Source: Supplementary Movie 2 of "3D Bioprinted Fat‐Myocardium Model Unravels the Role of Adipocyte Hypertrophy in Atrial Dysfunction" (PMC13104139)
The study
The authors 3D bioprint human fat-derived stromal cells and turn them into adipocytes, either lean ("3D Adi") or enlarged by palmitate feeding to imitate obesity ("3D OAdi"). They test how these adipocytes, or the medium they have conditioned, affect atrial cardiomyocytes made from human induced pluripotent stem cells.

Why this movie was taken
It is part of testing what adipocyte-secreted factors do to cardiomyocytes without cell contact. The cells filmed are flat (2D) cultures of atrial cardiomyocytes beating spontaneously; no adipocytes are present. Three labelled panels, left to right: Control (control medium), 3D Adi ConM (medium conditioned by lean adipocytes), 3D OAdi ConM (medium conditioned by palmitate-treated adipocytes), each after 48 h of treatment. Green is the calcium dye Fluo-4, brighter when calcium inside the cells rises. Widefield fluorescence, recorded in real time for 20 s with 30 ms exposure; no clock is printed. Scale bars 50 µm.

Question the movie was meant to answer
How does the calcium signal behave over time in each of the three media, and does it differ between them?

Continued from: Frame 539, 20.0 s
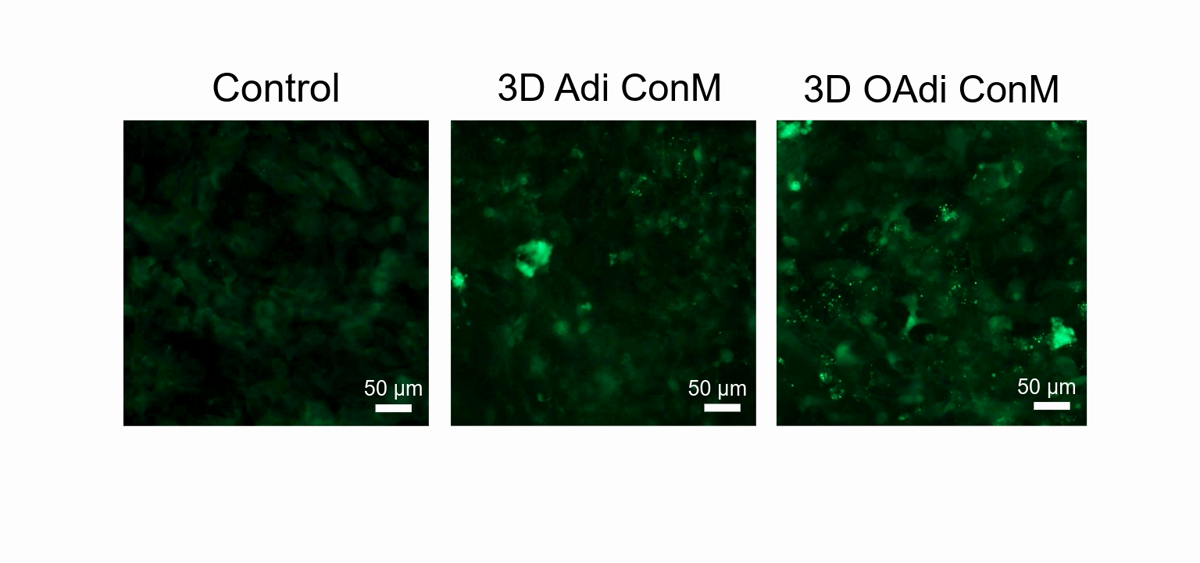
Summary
These atrial cardiomyocytes pace themselves. An action potential admits calcium, ryanodine receptors release more from the sarcoplasmic reticulum, and SERCA and the sodium-calcium exchanger then clear it; the first three parts are known in stem-cell-derived cardiomyocytes [PMC3069979], and Fluo-4 shows only the calcium. Control cells fire almost together every 1.6 s, from their first caught beat at 1.0 s to a new one at 20.0 s. Lean-medium cells fire from 1.7 s at 1.7 s intervals. In obese-adipocyte medium, ten beats begin at about 0.1, 2.1, 4.2, 6.4, 8.4, 10.5, 12.4, 14.4, 16.4 and 18.4 s, a period near 2.0 s. Transients stay above half their height for about 0.43 s in control, 0.46 s in lean medium and 0.62 s in obese medium, and are nine tenths cleared about 0.75, 0.8 and 1.1 s after firing. About half of the obese-medium field responds, strongly in a band and weakly beside it, against about nine tenths of the control field and three quarters of the lean-medium field.

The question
All three cultures show repeated, regular calcium transients. Lean medium differs little from control (about 35 against 38 beats per minute), whereas obese-adipocyte medium gives about 30, with longer transients. The movie answers partly. It shows the rates clearly within these fields, because every beat is visible in each. The slower decay shows at 5.1 s, when the obese-medium cells are still raised and control cells are dark after firing at nearly the same time. New images appear only every 0.1–0.2 s, so upstroke speed and conduction are barely resolved. No sheet skips a beat or fires early. Slower beating may itself lengthen the transient, since repolarisation depends on rate in such cells [PMC5575076]. One field per medium cannot establish a treatment effect, and unequal dye loading prevents comparison of amplitudes.

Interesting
First, the obese-medium culture responds unevenly. One end of the band rises slightly earlier and clears sooner in all ten beats, and cells on one flank respond weakly, later and for longer. Scattered light from the band would share its time course, so the flanking cells probably carry their own signal; they may be poorly coupled myocytes or non-myocytes. I am fairly sure of the pattern, not its cause. Voltage mapping with connexin and troponin staining would test it.

Second, a few single cells depart from their sheet. One elongated cell in lean-adipocyte medium peaks near 17.6 s while its neighbours clear and does not repeat this at the next beat; another there has prolonged transients near 5.3 and 15.4 s. Control holds similar cells, including a group with outsized transients at 2.7, 9.0 and 13.9 s, so this is not peculiar to adipocyte medium. Weak coupling or IP3-receptor release could explain it; confidence in either is low. Longer recording, cell-type staining and IP3-receptor blockade would help.

Third, bright puncta that do not beat are conspicuous in obese-adipocyte medium, fewer in lean medium and scarce in control. They might be dye in lysosomes, lipid-associated vesicles or debris, perhaps reflecting lipid stress. I am fairly sure they are static but unsure of their identity. Lysosome and neutral-lipid dyes, with a palmitate-only control, would distinguish these.

